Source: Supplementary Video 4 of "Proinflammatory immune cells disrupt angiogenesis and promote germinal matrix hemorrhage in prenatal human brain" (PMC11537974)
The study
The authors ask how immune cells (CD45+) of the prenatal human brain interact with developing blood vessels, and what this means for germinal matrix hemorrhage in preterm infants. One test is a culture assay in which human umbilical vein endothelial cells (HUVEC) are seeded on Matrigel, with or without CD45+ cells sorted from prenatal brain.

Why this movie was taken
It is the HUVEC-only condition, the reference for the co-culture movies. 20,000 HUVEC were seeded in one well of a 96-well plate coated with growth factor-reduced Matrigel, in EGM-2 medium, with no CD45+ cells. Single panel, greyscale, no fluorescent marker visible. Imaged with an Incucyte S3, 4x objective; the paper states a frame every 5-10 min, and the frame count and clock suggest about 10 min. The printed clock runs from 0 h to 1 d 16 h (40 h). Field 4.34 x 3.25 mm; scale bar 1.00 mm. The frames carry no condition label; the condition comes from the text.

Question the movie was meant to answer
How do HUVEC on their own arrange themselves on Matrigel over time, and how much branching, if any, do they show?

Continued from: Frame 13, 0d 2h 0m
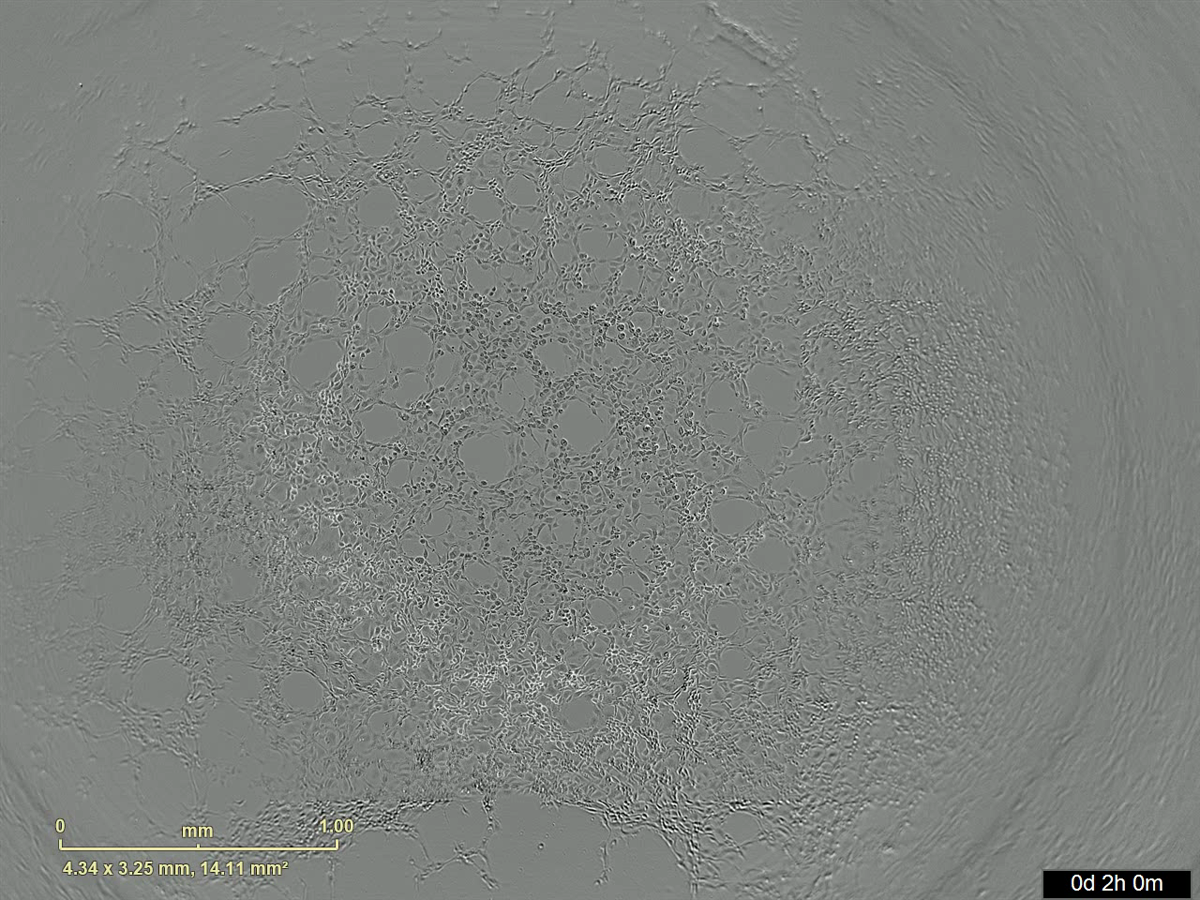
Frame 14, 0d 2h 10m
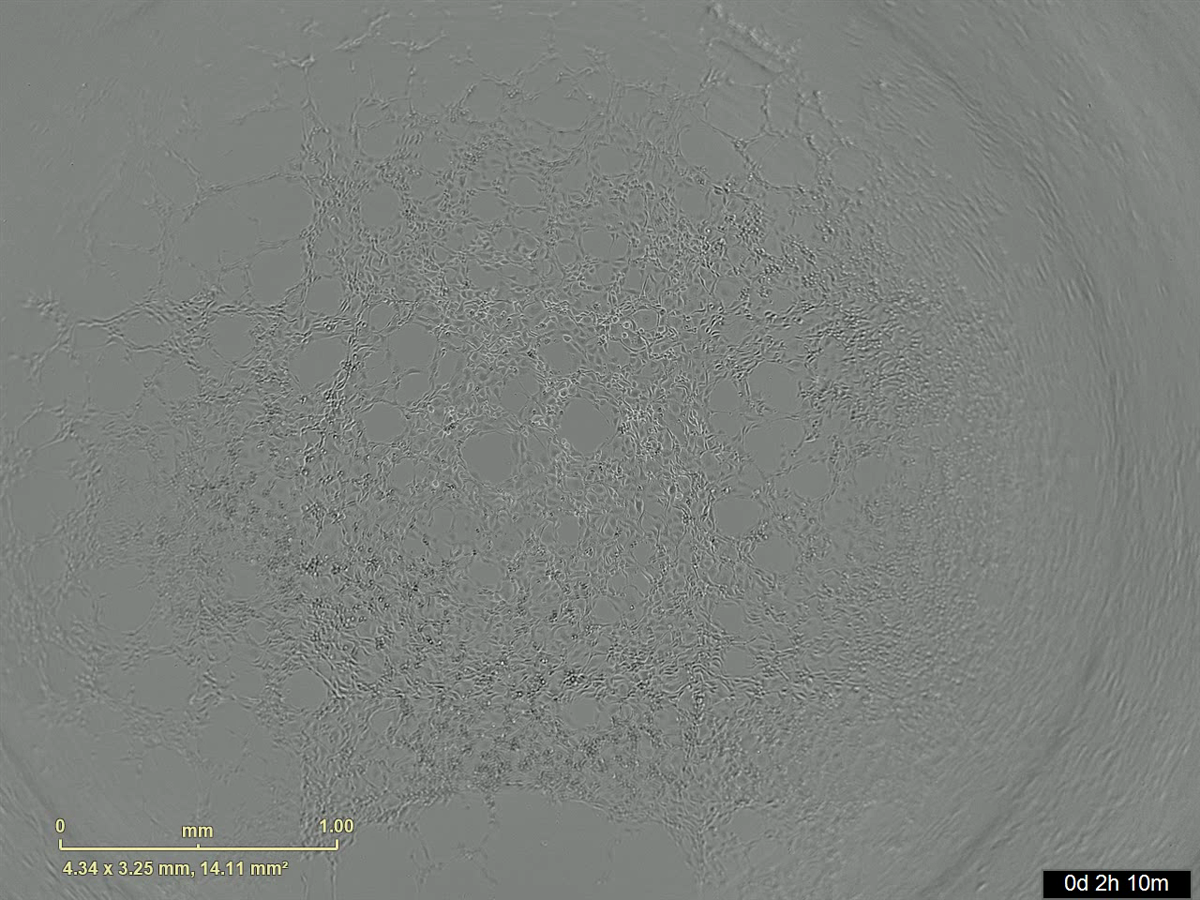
The endothelial mesh is holding its layout, with no clear step toward wider gaps or thinner cords in these ten minutes. The larger central bare patches keep their positions and widths to within what can be measured, and elongated HUVEC still line their rims. That persistence fits cells anchored to the gel and to one another, with traction that is either balanced around each patch or too slow to show in one interval. The lower margin, which had begun to retreat, lies at most about 20 µm further in, too little to separate from the change of focus.

The apparent loss of dark, rounded cells in the centre is not evidence of sudden spreading. Contrast has reversed across the well, with central cells now bright-edged and formerly bright lower cells dark, so focus moved through the layer. This strengthens the view that they are one population. Thin strands that look clearer toward the upper right edge may likewise have been there already, so they cannot be counted as new branches. The crowded centre remains broad multicellular bands, still uncompacted.

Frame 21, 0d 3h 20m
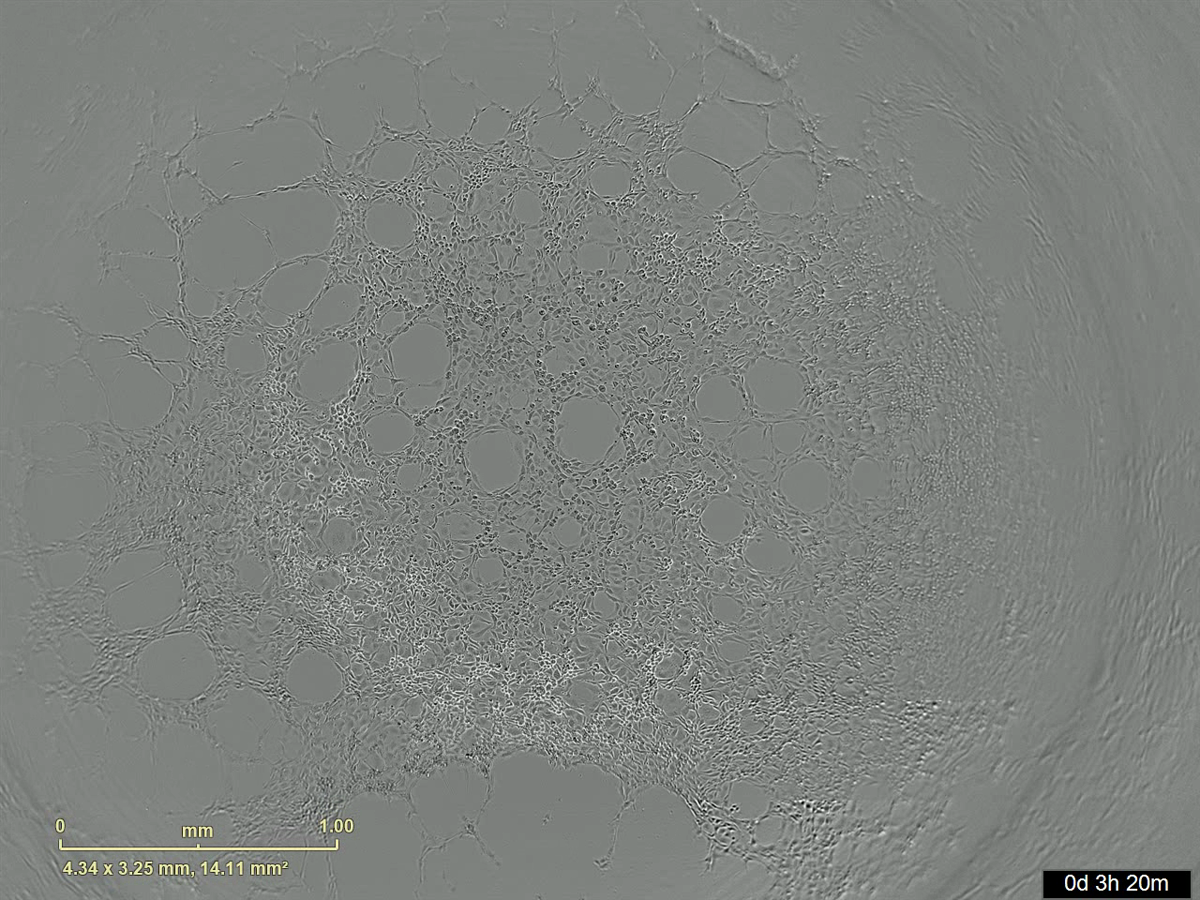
The endothelial cells keep pulling, and the deformation now reaches the whole mesh. Since 2 h 10 min the layer has drawn inward from several sides: bare patches left, right and above shift modestly toward the centre, while the lower margin retreats by a further 0.1 mm or so. The movement is steady from frame to frame, and a scratch near the well edge stays nearly fixed, so focus change alone is a poor explanation.

The central patches also widen gradually, from about 0.18 to 0.20-0.24 mm, with smoother rims lined by elongated HUVEC. Actomyosin traction passed through cell contacts and the gel probably drives both effects; whether the gel itself moves cannot be seen.

Sparser outer areas now hold longer, straighter strands meeting at branch points, as expected under tension, although sharper focus exaggerates the gain. Crowded central bands still contain many rounded cells, perhaps unspread or lying on top. Branching therefore continues without CD45+ cells, mainly at the periphery.

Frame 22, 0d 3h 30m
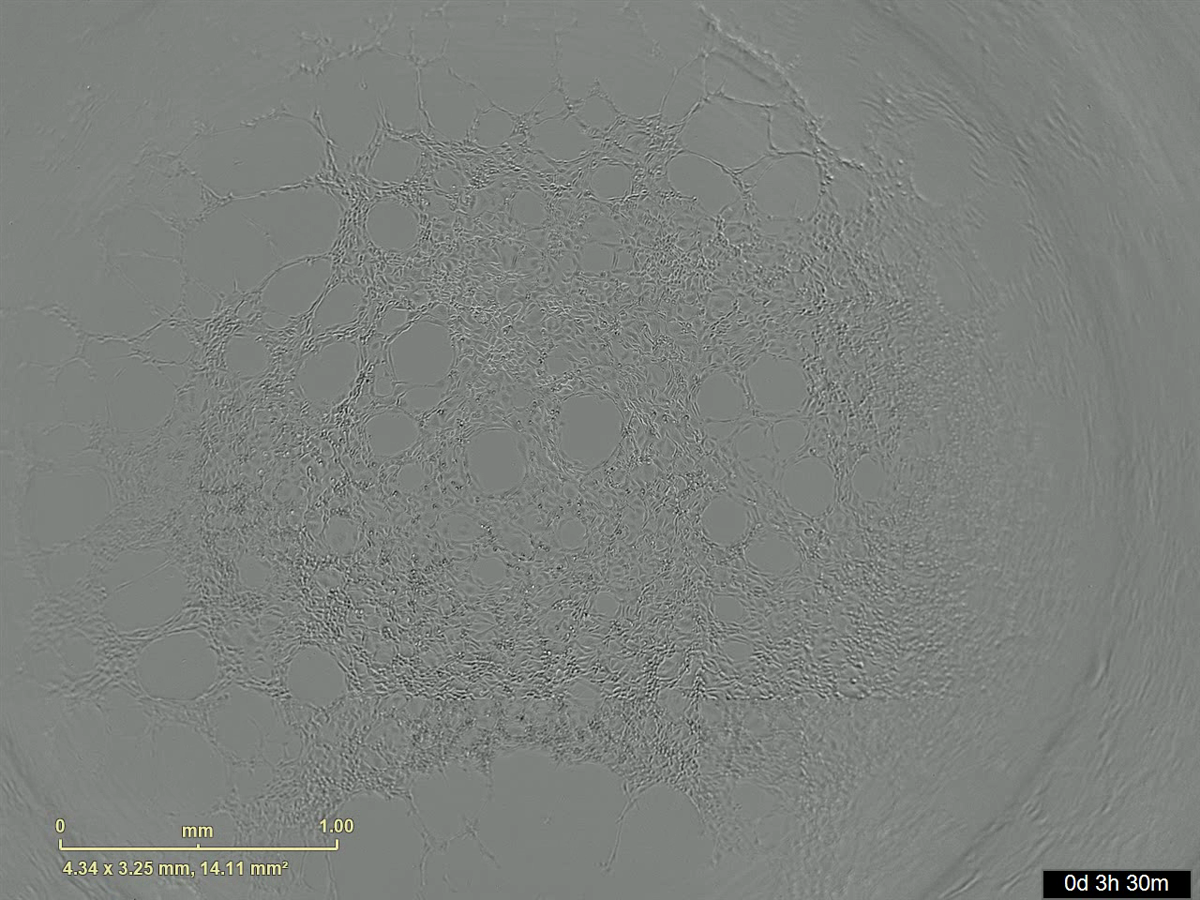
The endothelial mesh holds its layout over these ten minutes, with no measurable further step in the inward pull seen by 3 h 20 min. The larger bare patches keep their neighbours and widths, the largest staying near 0.23 mm, and elongated HUVEC still line their rims. The lower margin of the layer has not visibly retreated again. Most patches sit about 10 µm to the same side rather than converging, so this small shift is not evidence of contraction. Traction is probably still acting, but too slowly to show in one interval.

The apparent loss of rounded cells in the crowded centre, and of slender strands at the left periphery, comes with a change of focus across the well, so neither sudden spreading nor strand breakage can be claimed. The thin bridges that remain in focus, including those dividing small central gaps and the branched strands at the upper edge, persist, suggesting that these links bear the existing tension. The centre remains broad, uncompacted bands.

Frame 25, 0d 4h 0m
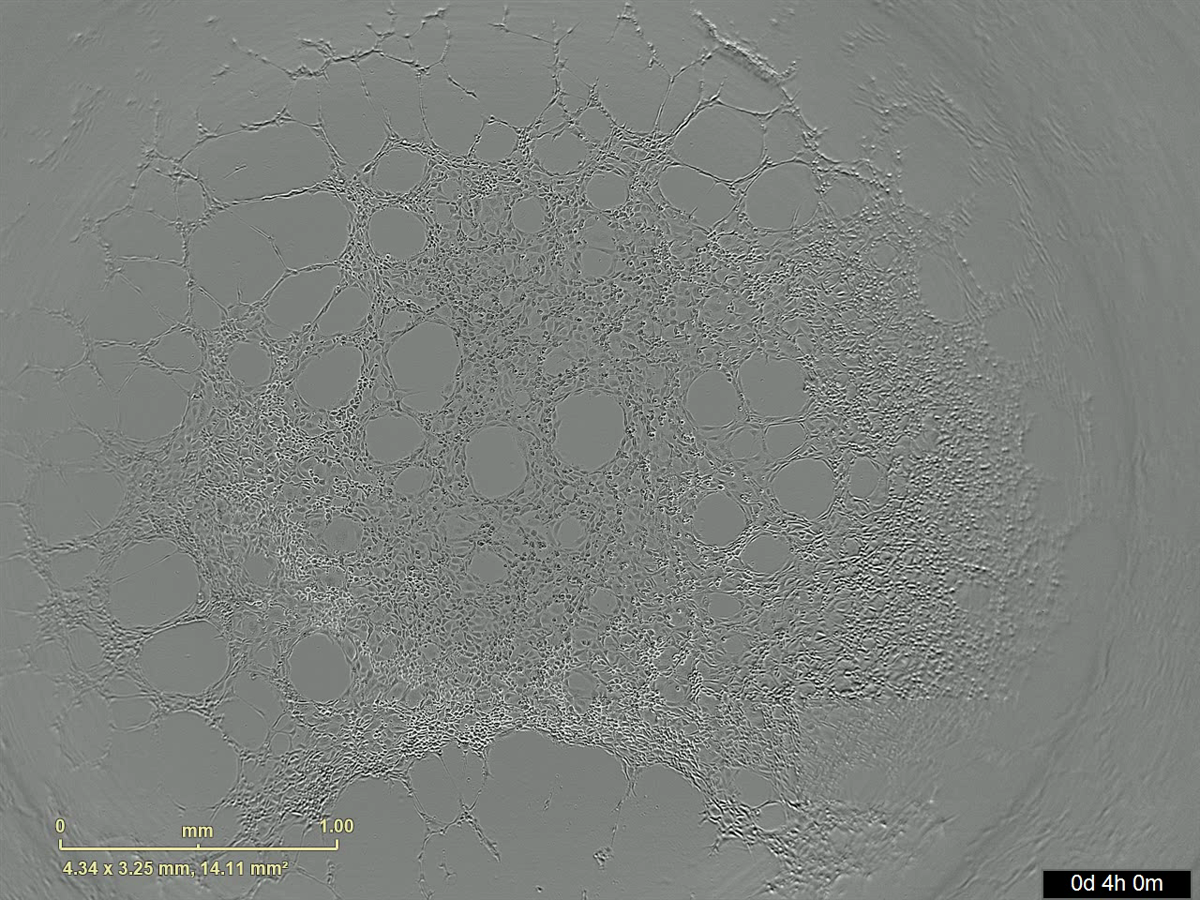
The endothelial layer keeps drawing inward, so the pause at 3 h 30 min was probably traction too slow to show in one interval. Patches on opposite sides shift about 15-30 µm toward the centre. The lower margin retreats by about 50-70 µm at a fairly steady pace, leaving small branched groups of cells in the bare area as it curves inward into a scalloped, crowded band. This margin, with little network beyond it to pull back, probably yields most easily to actomyosin tension.

The central gaps widen too, by roughly a tenth since the last comparably focused view, to about 0.23-0.27 mm, so traction is opening the centre. One central bridge fails under it: the thin process spanning the upper-left of these gaps, continuous at 3 h 30 min, has parted by 3 h 40 min, leaving a short stub on each rim at 4 h. Links only one or two cells thick are therefore already giving way inside the mesh, probably where contacts are few.

The rounded central cells and slender left-hand strands are visible again, supporting the view that focus had hidden them. Crowded bands persist in the centre while polygonal branching stays mainly peripheral, still without CD45+ cells. A few short strands end inside outer gaps, but whether these are failed bridges or unfinished ones is unclear.

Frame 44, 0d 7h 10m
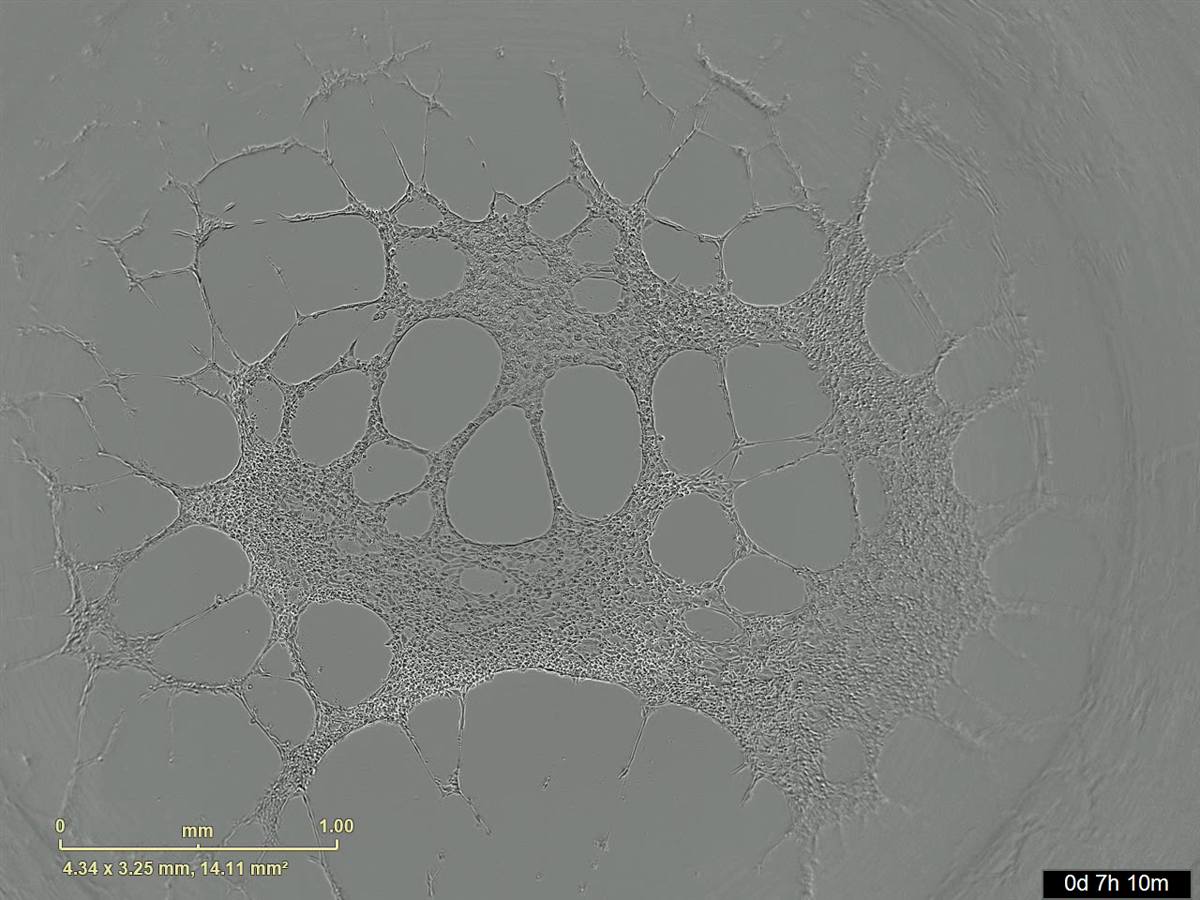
The endothelial layer passes from slow inward drawing to strong compaction, so the crowded centre is now becoming cords. Three neighbouring central gaps widen steadily from about 0.25 to just over 0.4 mm mean diameter, and the band between two of them narrows from roughly 0.1 mm to a thin straight cord by about 6 h. Meanwhile several small gaps below them close, and another is squeezed into a flat oval. This is coarsening by rearrangement: actomyosin pulling probably draws cells out of weak borders into thicker bands, where elongated HUVEC now lie along the likely line of tension.

The lower margin retreats another 0.2 mm or so into a smooth arc, with stretched strands still tethering cells left outside. The right side also draws in, although earlier blur hides its timing.

At the periphery this tension costs connections, but some breaks are first repaired. A long strand across the large upper-left gap loses its far end just after 4 h and is left as a stub. The cord above it opens a gap at about 5 h, is continuous again by 5 h 20 min, then parts for good by about 6 h 30 min, leaving a single elongated cell between its ends. A neighbouring strut breaks and rejoins within ten minutes. Remaining threads or nearby cell processes probably allow such rejoining until strain exceeds them. Without CD45+ cells, HUVEC are making fewer, larger meshes.

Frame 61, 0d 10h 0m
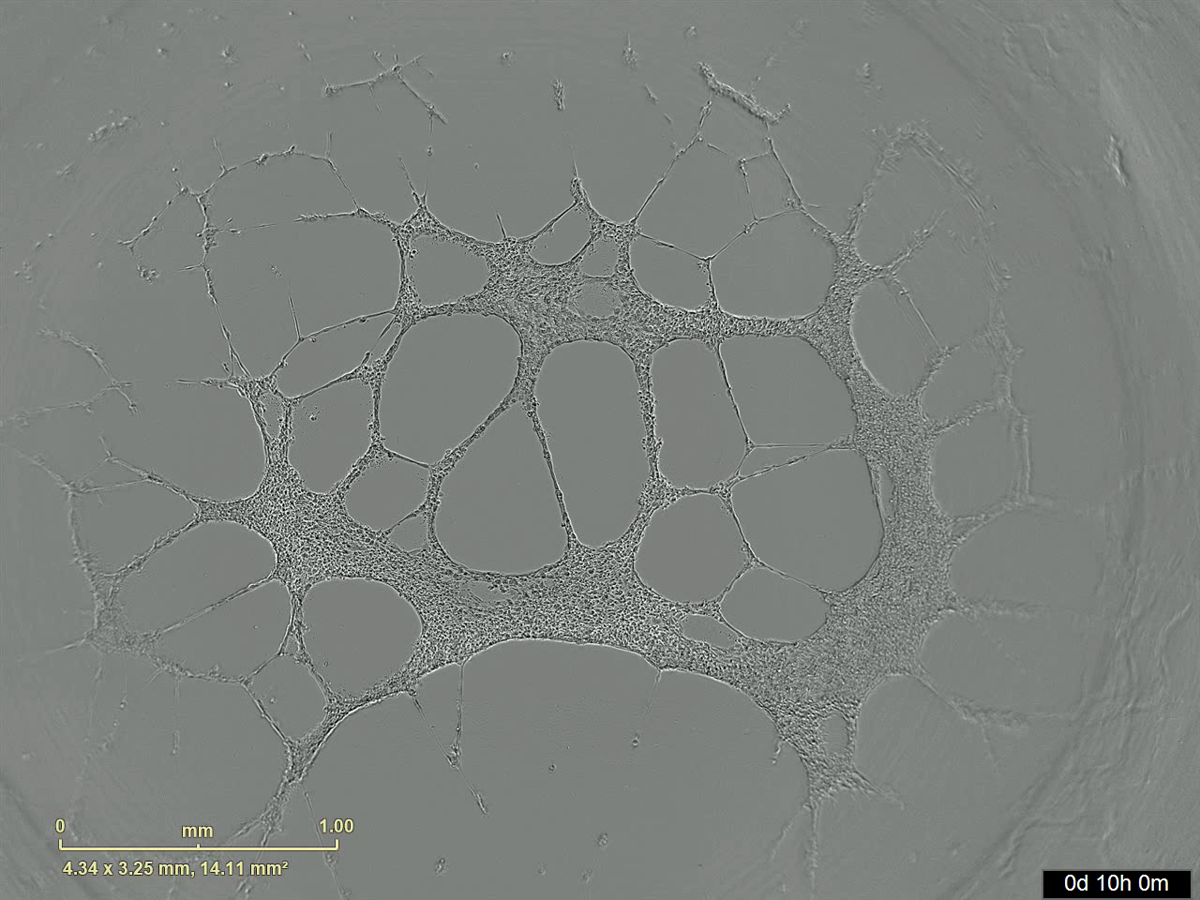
The endothelial cells keep compacting steadily, turning the broad central sheet into a frame of thick bands joined by taut cords. The three large central gaps enlarge, the rightmost lengthening from about 0.55 to 0.75 mm, while the band beneath them shrinks from roughly 0.45 to 0.25 mm as its lower margin moves in another 0.1 mm. Small gaps embedded in the bands narrow or close, so coarsening continues. The HUVEC are probably packing closer or piling up under actomyosin tension, since no mass shedding is visible, though cell number cannot be counted.

The central cords lengthen without breaking, whereas weak outer links fail: strands at the upper edge lose contact and leave isolated fragments, and one tether below shortens to a stump. The upper-left cord still ends freely, supporting its earlier rupture. Few cells share the load in such strands, or their grip on the gel may be poor. Without CD45+ cells, the outer branching is now being pruned, and no clear new sprouts replace it.

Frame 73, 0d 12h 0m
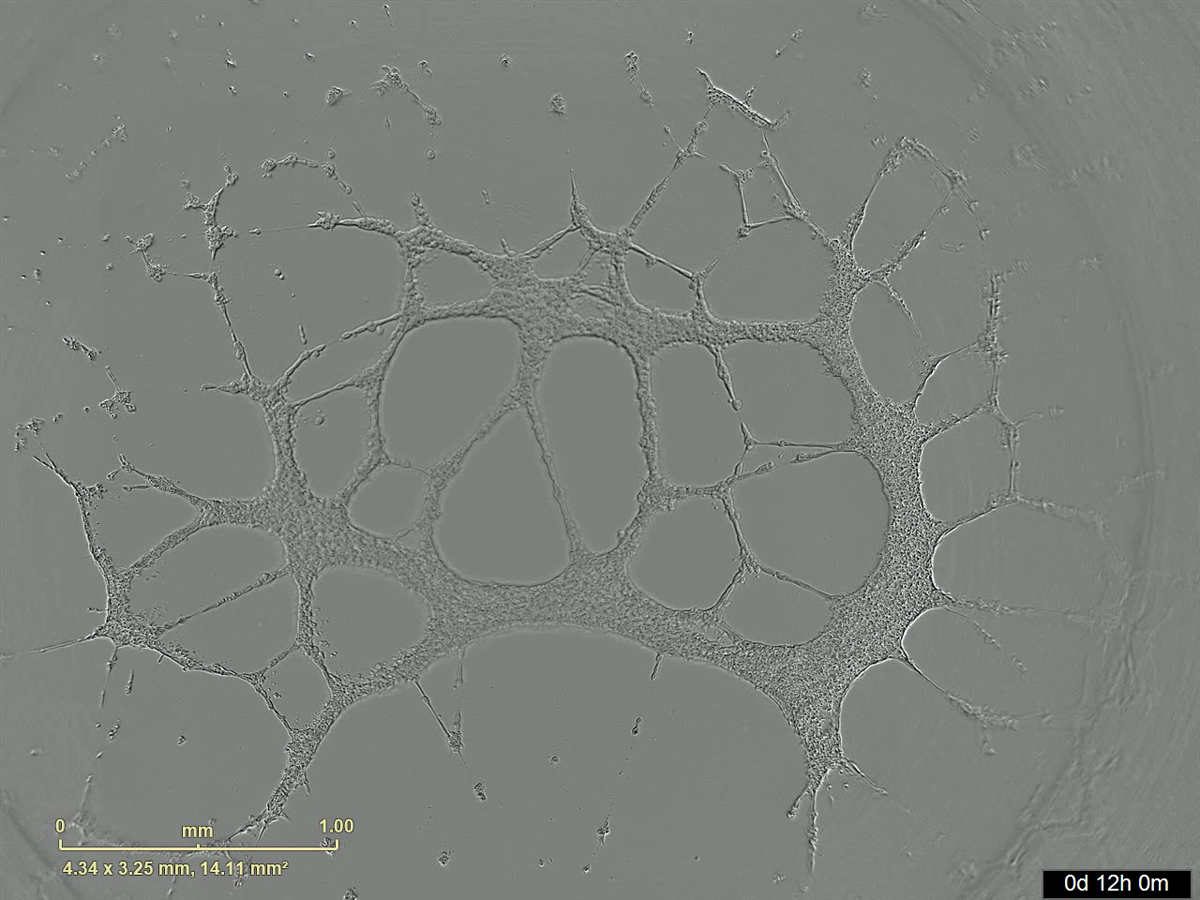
The endothelial cells keep compacting the thick bands, but tension is now breaking established cords inside the network as well as at its edge. The three large central gaps hardly widen, while the band beneath them thins from about 0.24 to 0.16 mm. The lower right limb narrows too, and small holes within the bands close or shrink to slits, so HUVEC are probably packing tighter or piling up.

A long cord in the right-central mesh, continuous at 11 h 30 min, has parted by 11 h 40 min. It fails at a stretch so thin that only one cell process seems to span it, and its two ends still point at each other across bare gel at 12 h, one of them rounded into a bulb. Neighbouring meshes are thereby joined. Links at the upper left and upper right also appear to have parted, so the earlier resistance of inner cords does not extend to all of them. Cell contacts or grip on the gel probably failed under actomyosin pull.

Outer fragments look more beaded and clumped, consistent with retraction, but sharper focus there exaggerates this. Without CD45+ cells, branches are still being lost, and no clear new sprouts appear.

